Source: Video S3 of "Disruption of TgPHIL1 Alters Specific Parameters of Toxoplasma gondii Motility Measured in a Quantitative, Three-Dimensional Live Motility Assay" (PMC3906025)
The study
The authors image live T. gondii tachyzoites, the fast-replicating invasive stage, in Matrigel, an extracellular matrix-like gel. They track positions in x, y, z and time, and compare wild-type parasites with a mutant lacking a cytoskeleton-associated protein and its complemented line. Motility is more usually studied on coated glass, a flat surface.

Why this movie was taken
It shows the basic assay with untreated wild-type (RH strain) parasites, released from human fibroblasts and suspended in diluted Matrigel at about 35°C. Grey signal is Hoechst 33342, which labels parasite nuclei; cell bodies are not labelled. Small square markers and lines appear to be tracking-software spots and tracks; one track chosen by the authors is green. Single perspective view of a 3D volume; the yellow box in the inset appears to mark the part shown. Full volume 402 × 401 × 40 µm, 1 µm z-slices, one stack about every 0.88 s for about 60 s; clock printed. Scale bar 10 µm.

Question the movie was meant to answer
How do individual parasites behave within a three-dimensional gel over one minute, and what is the form of any paths they take?

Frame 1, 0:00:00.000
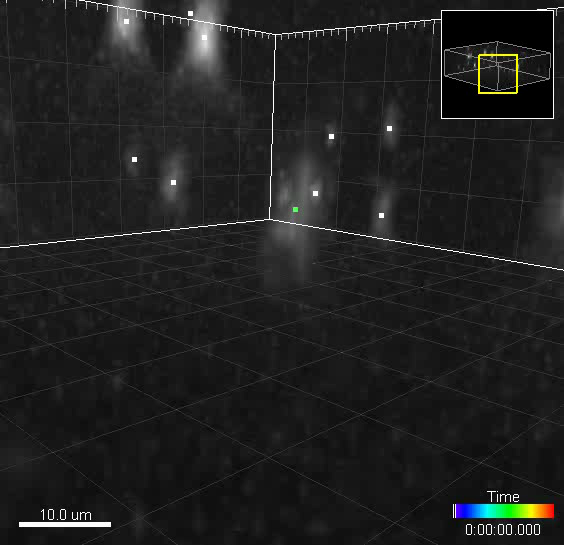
Toxoplasma tachyzoites, crescent-shaped cells about 7 µm long, are suspended here outside their host cells in a protein gel they must push through. They have no locomotory cilia or pseudopods. In work on flat surfaces, they glide when myosin A, anchored in the inner membrane complex beneath the plasma membrane, drives actin filaments and linked surface adhesins rearward, so a gripped substrate sends the cell forward. Adhesins and motors are delivered and switched on through calcium signalling, and spiral subpellicular microtubules help give the cell its twisted shape. On glass this yields circles, upright twirling and short helical turns. The gel offers contact on all sides, so the movie can test which path the same machinery produces when the cell is free to move in depth.

At time zero, Hoechst shows scattered nuclei, about ten of them marked, with no paths yet drawn, so one cannot tell movers from resting cells. The parasite the authors chose lies in a loose group of nuclei, perhaps siblings from one host cell or merely cells overlapping in depth. The nuclei look tall because optical resolution is poorer along z, so their shape does not reveal body orientation; each nucleus reports only its cell's position.

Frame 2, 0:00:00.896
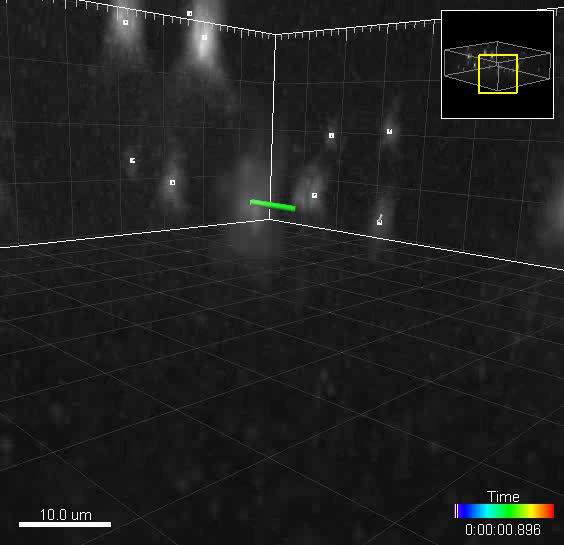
The chosen parasite is already gliding, covering about 5 µm by the scale bar in 0.9 s, most of its own body length. Its nearest marked neighbour stays almost in place as the diffuse Hoechst signal leaves the group. Because neighbouring cells hardly shift, gel flow or stage drift cannot explain the move, so the parasite is probably driving itself.

The apparent speed, near 5 µm/s, exceeds the maximum of about 3 µm/s reported for tachyzoites (PMC9839348). The scale bar holds at only one depth in this perspective view, and the chosen nucleus looks two to three times as broad as others, so the cell probably lies close to the viewer. Its true sideways speed may therefore be nearer 3–4 µm/s, and a nucleus moving during a z-sweep is also smeared. The two points drawn so far can only give a straight segment and cannot show whether the path curves.

Most other marked parasites stay within position jitter; one shifts by under a micrometre. Motility is therefore uneven between cells, perhaps because they differ in calcium signalling or grip on the gel.

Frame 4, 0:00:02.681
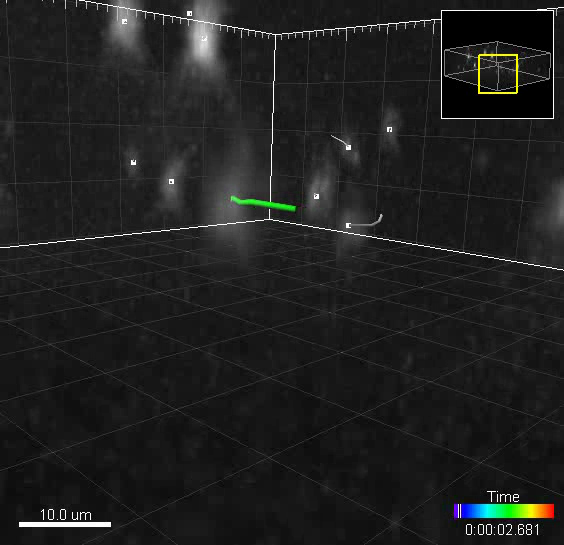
At least three parasites are now moving through the gel, each on its own schedule and heading. Two that had been nearly still have set off: one covers about 2.3 µm at roughly 1.3 µm/s, while another starts slowly, turns through nearly a right angle and reaches about 2.7 µm/s. The two head in roughly opposite sideways directions while other marked cells barely shift, which strengthens the case for self-propulsion over flow or drift. The submicrometre shift noted earlier was probably the start of this second path.

The chosen parasite has slowed to roughly 1–1.5 µm/s in this view and its path now kinks. Part of its motion may run along the line of sight, so true slowing is uncertain, and the initial 5 µm/s was at best a brief burst, or a tracking error on a blurred nucleus.

The staggered starts would fit calcium signalling or adhesin engagement switching on separately in each cell. These bends could begin a helical path, but no turn repeats yet.

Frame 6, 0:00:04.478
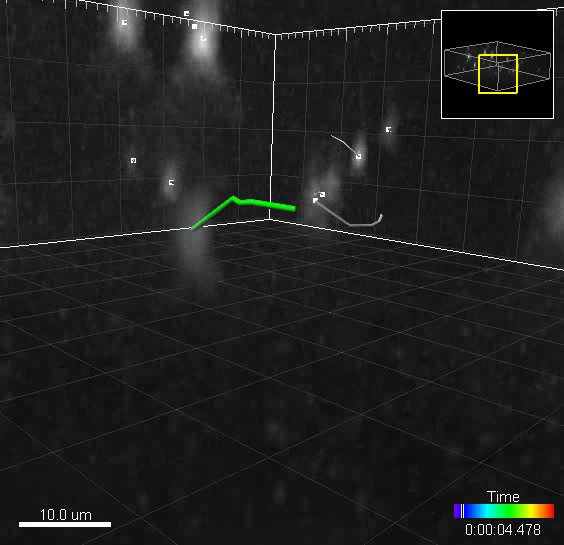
The gliding parasites are changing speed within a second, and each does so on its own timing. The chosen cell turns by roughly 70° in this view, then speeds up from about 2 to nearly 4 µm/s by the scale bar as its Hoechst signal travels with the track. This makes its initial fast step more believable as a real burst, although the cell is still drawn large, so both speeds are probably overestimates. A second glider does the reverse: after a step at nearly 4 µm/s, it slows to about 1 µm/s beside an almost stationary neighbour, where their overlapping nuclei make its tracked position less certain. The third advances about 1.4 µm, then stops.

Because one cell accelerates while others slow, temperature or gel flow is an unlikely cause. Each cell's adhesins probably grip and release the matrix locally, with motor activation or gel density also possible limits; none is visible here. The two longer paths now bend twice, as parts of a helix would, but the turns are irregular and neither completes a cycle.

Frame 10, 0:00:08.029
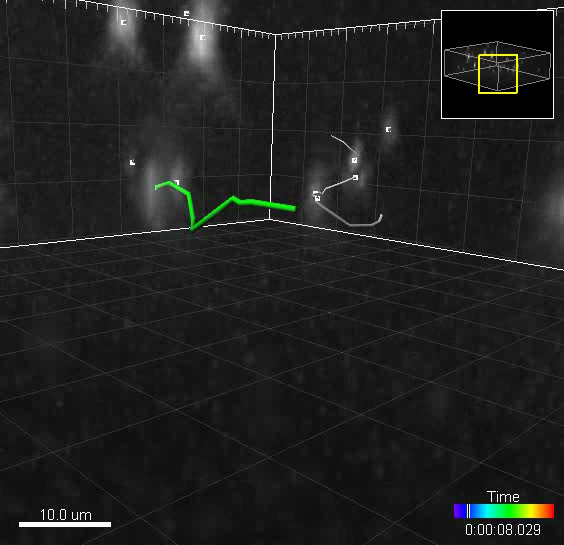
The chosen parasite has made a second sideways swing, so its path begins to resemble a corkscrew. After its fast run it slows to about 1 µm/s while turning by roughly 120° in this view, then resumes at about 3 µm/s before easing to under 2. Its Hoechst signal follows this rise, supporting a real change of course. Two similar bends now lie about 7 µm, roughly one body length, and 4.5 s apart. A helix seen side-on would look like this, perhaps because adhesins pulled along a twisted cell surface rotate it as it advances; one repeat in projection cannot exclude irregular turns.

Near the stalled second glider, its formerly still neighbour departs at about 2 µm/s. It may have just switched on its motility, but the overlapping nuclei could also have swapped tracks, so the "stalled" cell may be the one that moved on. The third cell stays nearly at rest, so activity remains intermittent and cell-specific.

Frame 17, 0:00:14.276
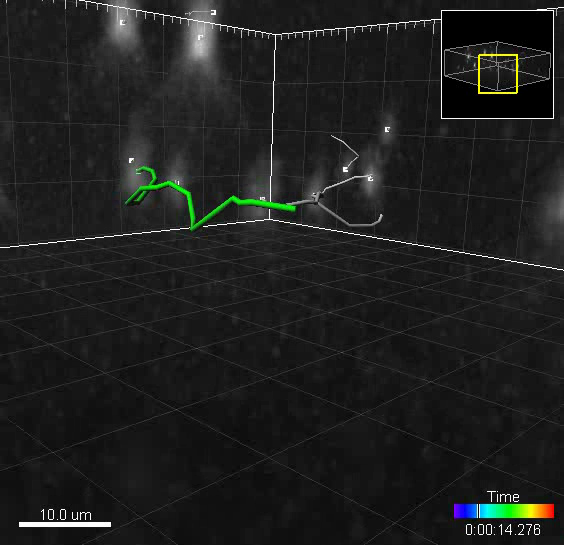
The chosen parasite keeps gliding but gains little ground in this view. It travels roughly 10 µm in 6 s and ends only about 2.5 µm from where it was, having turned sharply, crossed its own projected path and curled over again. This third similar swing strengthens the corkscrew reading. If the helix axis now points more into the depth of the gel, as the thinning track suggests, turns would appear as loops; an irregular change of heading is still possible.

Stalling proves reversible. After several seconds of near rest, one of the two overlapping parasites at the second glider's stop bursts away at about 4–5 µm/s, then slows, and a Hoechst-labelled nucleus appears along its new path. It may have rebuilt adhesive grip or received another calcium signal, though which cell left remains uncertain. A previously resting parasite also starts, moving about 3 µm, while the cell that departed earlier halts after about another 1.5 µm. The third cell only creeps.

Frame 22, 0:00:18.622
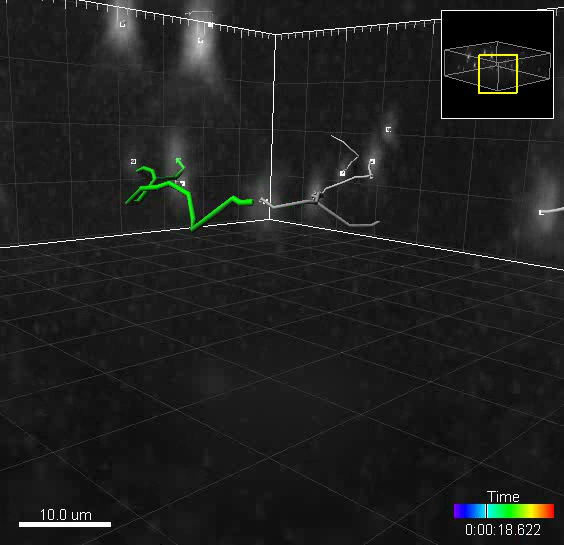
The chosen parasite pauses, then glides back across its own projected path. It barely moves for about a second, drops about 1.5 µm as it finishes curling over, crosses roughly 2.7 µm at about 3 µm/s, then bends again and slows to about 1 µm/s. Its Hoechst signal leaves the old position and follows, although it passes a resting neighbour closely enough for the tracker to have confused the two.

The repeated curving fits a body that rotates as it glides. However, the reversal means this cannot be a corkscrew along one fixed side-on axis: either the axis runs into the depth or has bent, or the turns are irregular. The lost first part of the track is the software trimming old positions.

The parasite that left the stalled pair first, and had halted, now creeps at about 0.4 µm/s, turned nearly at right angles, while the one that burst away later barely moves. Another arrives from outside the view, also slowly. Fast glides thus give way to slow phases in separate cells, probably through local loss of grip or reduced motor activity.

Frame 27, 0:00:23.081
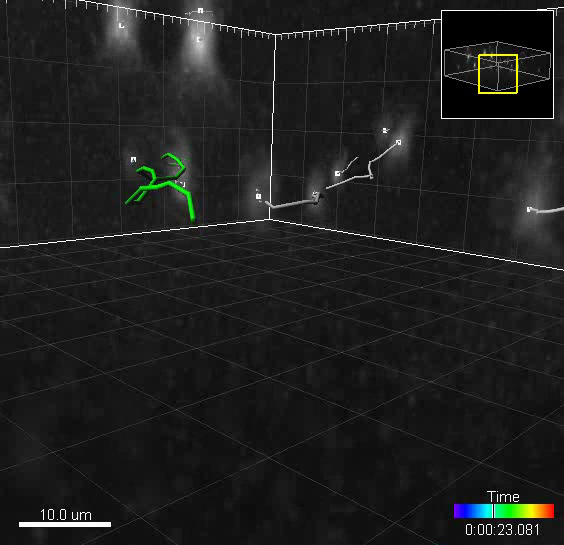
The chosen parasite is still rotating as it glides, and its path now closes into a small loop. It curls over, drops back and turns inward, covering roughly 4 µm at about 1 µm/s in this view while gaining little ground. Since its earlier leftward run, the recent turns have all bent in the same rotational sense. This favours a helix with its axis tipped into the depth of the gel over random changes of heading. Its nucleus has narrowed by nearly half since that run, and perspective makes a receding nucleus shrink in this way, so the cell is probably moving away from the viewer and the helix would be left-handed. A consistent sense would follow if adhesins were pulled rearward along a fixed twist in the cell cortex, though neither is visible here.

The parasite that left the stalled pair first speeds up again, reaching about 1.5 µm/s, then slows and halts beside a resting neighbour after about 3.5 µm. The cell that came in from outside creeps at roughly 0.3 µm/s, and most others stay put, so gliding remains intermittent in each cell.

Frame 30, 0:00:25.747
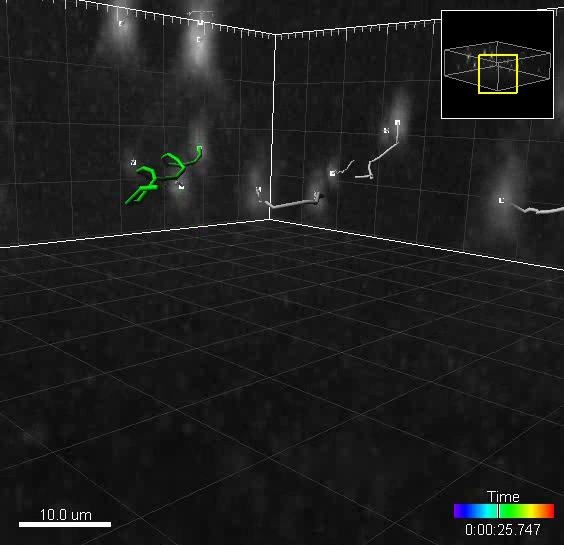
The chosen parasite leaves its loop and starts another turn of the same kind. It runs about 2.5 µm at nearly 3 µm/s in this view, then slows to about 1 µm/s as it curves upward, with its Hoechst signal following. The path now shows successive hooks bent in the same rotational sense, each displaced a few micrometres from the last. This supports a helix viewed obliquely over simple circling or random turning, although its depth is still unmeasured. Some of the fast-slow rhythm may therefore come from motion along the line of sight, rather than from changes in motor output.

The parasite halted beside a resting neighbour restarts after about a second. It turns roughly 45° and reaches about 1.4 µm/s, so contact was not a lasting block. The cell that came from outside speeds up from its creep to about 1.5 µm/s. Both probably regained adhesive grip or motor drive, while most other cells barely shift.

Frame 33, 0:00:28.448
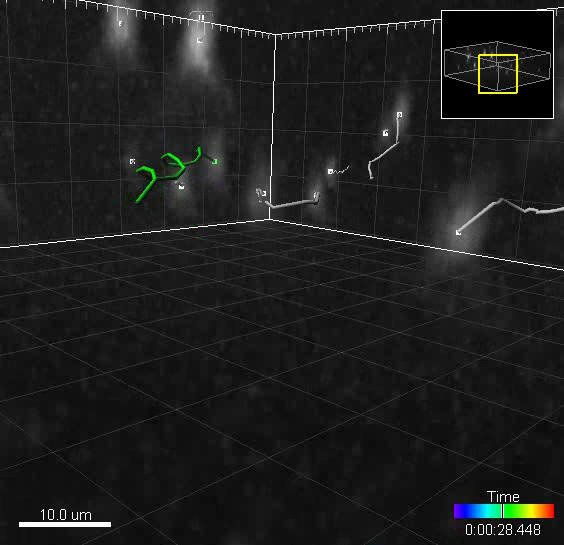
The chosen parasite turns over the top of another curl, so its corkscrew-like course continues. It barely moves in this view for about 1.8 s, then drops away about 2.2 µm at roughly 2.4 µm/s, with its Hoechst signal displaced the same way. The bend has the same rotational sense as the earlier hooks and lies farther along the path, which strengthens the oblique-helix reading. A similar pause preceded an earlier run at the end of a curl. The cell may move mostly along the line of sight at that phase, although a real stall while the adhesins renew their grip remains possible.

The cell from outside the view creeps at about 0.5 µm/s, then bursts forward nearly 5 µm in 0.9 s after a sharp turn. The nucleus follows the track, but perspective probably inflates the speed, since the thickening track suggests it is approaching. Meanwhile the restarted parasite slows to about 0.3 µm/s, so bursts remain specific to each cell.

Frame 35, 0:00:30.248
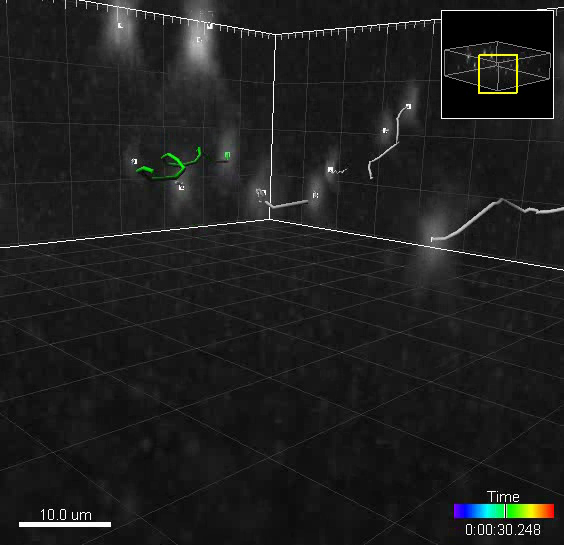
The chosen parasite sweeps through the bottom of its next turn, so its corkscrew-like gliding now repeats in timing as well as shape. After the drop, it crosses sideways at about 1.5 µm/s and curves upward at about 0.8 µm/s in this view, its Hoechst signal following. It made a similar upward bend, also while slowing, about 4.5 s earlier and 3 µm back, close to the interval between the first two bends. A regular period with one rotational sense is hard to get from random reorientation. It fits adhesins being pulled along a fixed twist in the cortex, so that advance and rotation stay coupled, though depth remains unmeasured.

The parasite that burst forward keeps going at roughly 1.5–2 µm/s, bending smoothly by about 30°. The restarted parasite recovers from 0.3 to nearly 1 µm/s as it veers sideways. Neither completes a turn, and most other cells remain nearly still.

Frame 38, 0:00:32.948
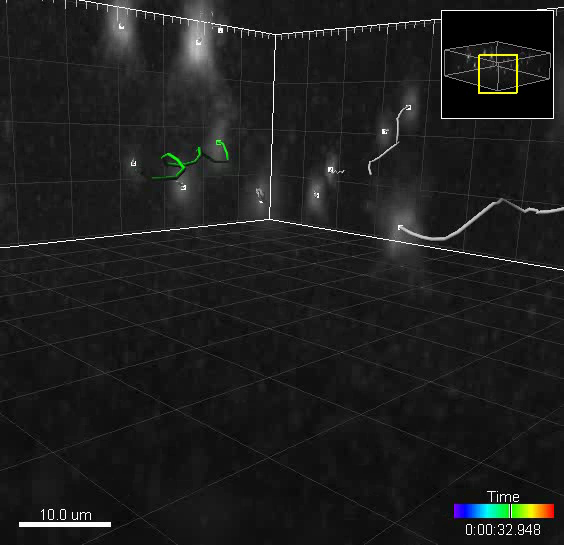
The chosen parasite completes another curl of its corkscrew-like path, pausing at the same phase as before. It climbs at about 1.4 µm/s in this view, slows to about 0.5 µm/s as it bends over, then barely moves for the last 0.9 s, its Hoechst signal shifting with it. The new crest lies about 2 µm beyond the last, roughly 5 s later, with the same rotational sense. Slowing that recurs at one point in the turn argues against random loss of drive. In other work, tachyzoites in 3D gels show regular oscillations in speed and curvature, and pass through a ring of attachment fixed in the gel about once per body length, speeding up once it is past mid-body (PMC9839348). A similar cycle of grip and advance could set this rhythm; motion along the line of sight may add to the pause, and a nuclear label cannot separate the two.

The parasite that came from outside holds about 1–1.6 µm/s and has now bent smoothly from descending to climbing, about 65° in all. An arch followed by a trough is how a side-on helix would look, so a second cell may share this form, but it has not repeated. The restarted parasite has halted again, showing that gliding remains intermittent.

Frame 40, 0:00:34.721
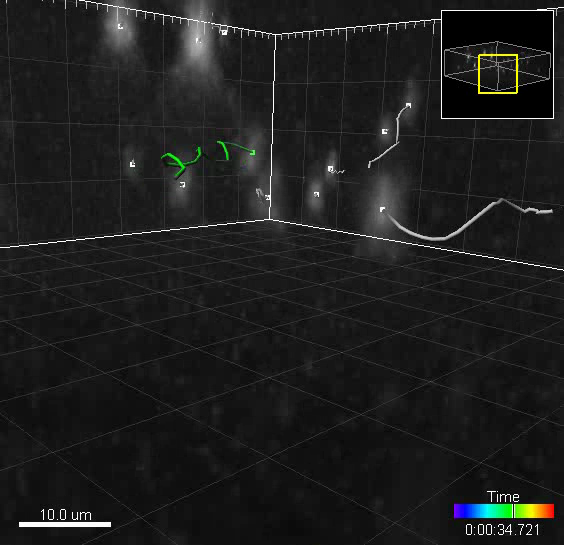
The chosen parasite breaks out of its pause and runs forward again, so the cycle of crest, pause and run now repeats. It leaves the crest at about 1.6 µm/s, then reaches nearly 2.8 µm/s, covering almost 4 µm with its Hoechst signal following. The previous run left its crest at a similar speed about 5.4 s earlier. Such regularity favours advance coupled to body rotation over chance release of grip. The thinner track suggests it is receding, so part of the pause may be motion in depth. The path doubles back sharply at this crest, so the sense of rotation cannot be read here.

The parasite from outside the view holds about 1.4–1.7 µm/s and climbs more steeply, bringing its smooth bend to roughly 80°. Its broad trough fits a side-on helix but has still not repeated. The restarted parasite stays halted, and a resting one shifts under 1 µm, too little to call gliding.

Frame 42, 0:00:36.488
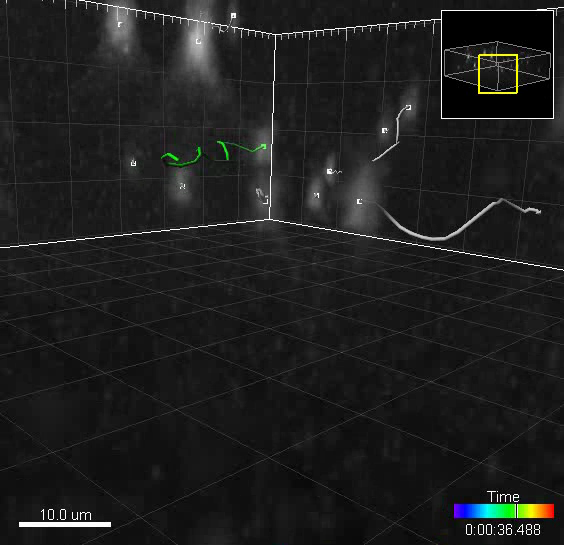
The chosen parasite rounds the bottom of another turn and curves upward, so run is again followed by a slow climb. After its near 2.8 µm/s run, it covers about 1.4 µm at roughly 0.8 µm/s in this view and bends by about 45°, its Hoechst signal following. It made the last such upturn at a similar speed about 5–6 s earlier and with the same rotational sense, which could not be read at the crest. This again favours advance coupled to body rotation.

The parasite from outside keeps gliding, from about 1.2 to 1.9 µm/s, while its climb flattens. Its bend has therefore reversed in projection, as a side-on helix requires, but no second crest is complete and its thinning track suggests it is also receding.

Another parasite, nearly still before, moves about 2 µm and speeds up to roughly 1.6 µm/s, probably as its own motors or grip engage. The restarted cell remains halted.

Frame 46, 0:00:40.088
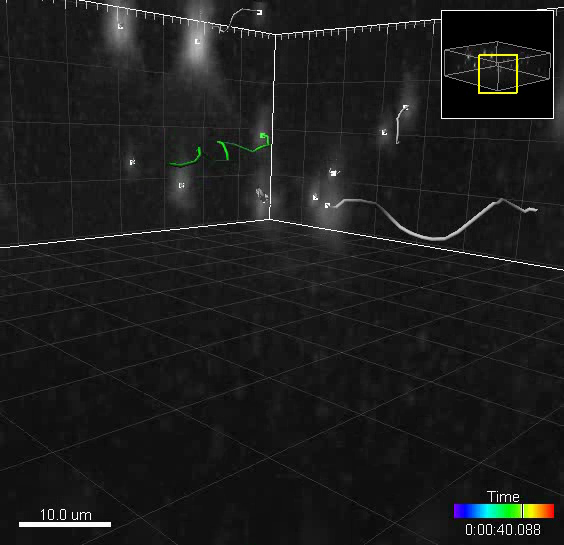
The chosen parasite curls over another crest, but this turn is slower than the last. It climbs and doubles back at only about 0.3–0.8 µm/s in this view, its Hoechst signal shifting with it. The rotational sense is unchanged, and the crest lies about 5 µm beyond the previous one, roughly 7 s later instead of 5. Advance and rotation may therefore remain coupled while drive or grip varies, making the earlier regular period only approximate; hidden motion in depth also remains possible.

The parasite from outside now completes its second arch and descends. Crest, trough and crest, spanning about 12 s, strengthen the case that a second cell follows a helix, seen obliquely because it also recedes. It then slows from about 1.8 to 0.5 µm/s as it overlaps a resting neighbour. Its nucleus still looks nearly twice as broad as that neighbour's, so the two probably lie at different depths and weakened grip or motion in depth explains the slowing better than contact.

The newly started parasite bends, then falls from about 1.3 to 0.3 µm/s, while the restarted cell stays halted.

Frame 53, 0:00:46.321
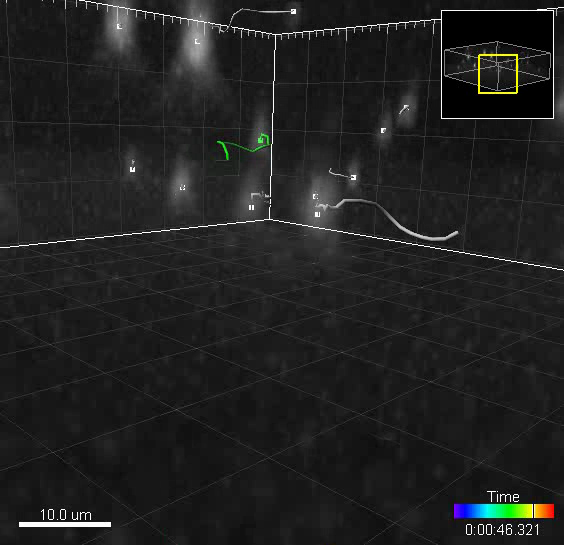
The chosen parasite has stalled at its crest. In over 6 s its nucleus shifts by well under 1 µm in this view, against earlier pauses of 1–2 s. Motion straight along the line of sight for so long is unlikely, so this is probably a real loss of grip or motor drive. The slow last turn, which I read as variable drive, was probably the run-down into this stop. No new turn forms while advance is lost, as coupling of the two would predict, but a nuclear label cannot rule out the body spinning in place.

The helical glider from outside creeps about 1 µm farther across its neighbour's projected position and then all but stops. Meanwhile the third of the early gliders, at rest since it crept back, moves about 2 µm at roughly 0.5 µm/s, its nucleus separating from the group, then halts. A cell below the chosen one shifts sideways by up to 2 µm. The upper one recovers from its creep to about 1–1.4 µm/s along a straight course. In the last stack several tracked positions, including the chosen cell's, drop together as the background brightens, so those drops are a disturbance of that stack, not gliding. Stops and starts at once argue against gel-wide stiffening or cooling and for control within each cell.

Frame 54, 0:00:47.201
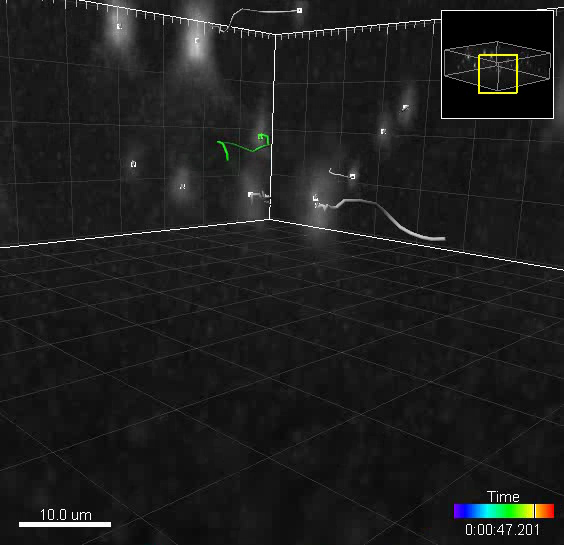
The chosen parasite stays stalled at its crest, now for about 7 s: its nucleus shifts by only about 0.5 µm in this view and no new turn begins. A stop this long favours real loss of adhesive grip or motor drive over motion hidden in depth.

The tracked positions that dropped together one stack earlier have returned to where they were, as expected if that stack was disturbed and the parasites themselves did not move. The cell below the chosen one is therefore at rest, and the helical glider remains nearly still, its nucleus overlapping its neighbour's in this view.

The upper parasite alone clearly keeps gliding, straight on at about 0.7 µm/s, slower than before. With the third early glider also halted again, most parasites are now between bouts of motility, while the upper one shows that the gel still permits movement.

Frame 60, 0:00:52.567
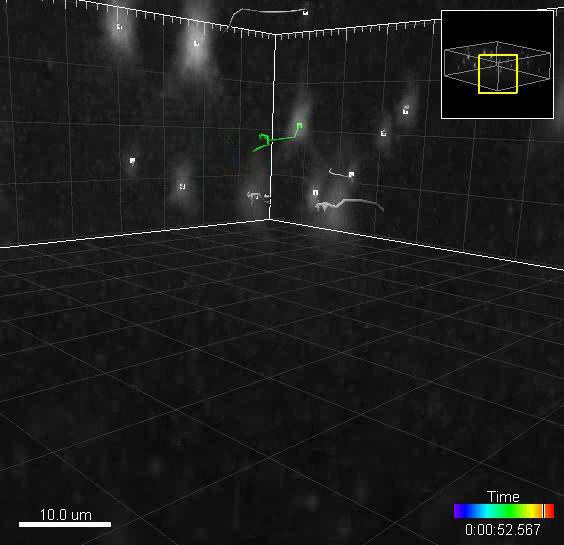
The chosen parasite restarts after roughly 10 s near its crest, so its long stall was a reversible loss of drive or grip. It stays put for another 2.7 s, creeps for one interval, then runs about 2.8 µm at roughly 3 µm/s in this view. It next turns upward by about 60° and slows to between 1.5 and 2 µm/s, its Hoechst signal following. Pause at the crest, fast run and slower upturn are the familiar order, with the same rotational sense, as if gliding resumed where the cycle stopped. This fits advance coupled to rotation by a fixed cortical twist and makes free spinning during the stall less likely. A fresh calcium signal or renewed adhesive grip may have restarted it; neither is visible.

The upper parasite gains under 1 µm in over 5 s, so it has almost stopped. The helical glider restarts slowly: its nucleus and track shift together by about 1.4 µm, back along its own projected path and away from its neighbour. The nucleus also broadens, so the cell has probably turned toward the viewer. The other marked cells only jitter.

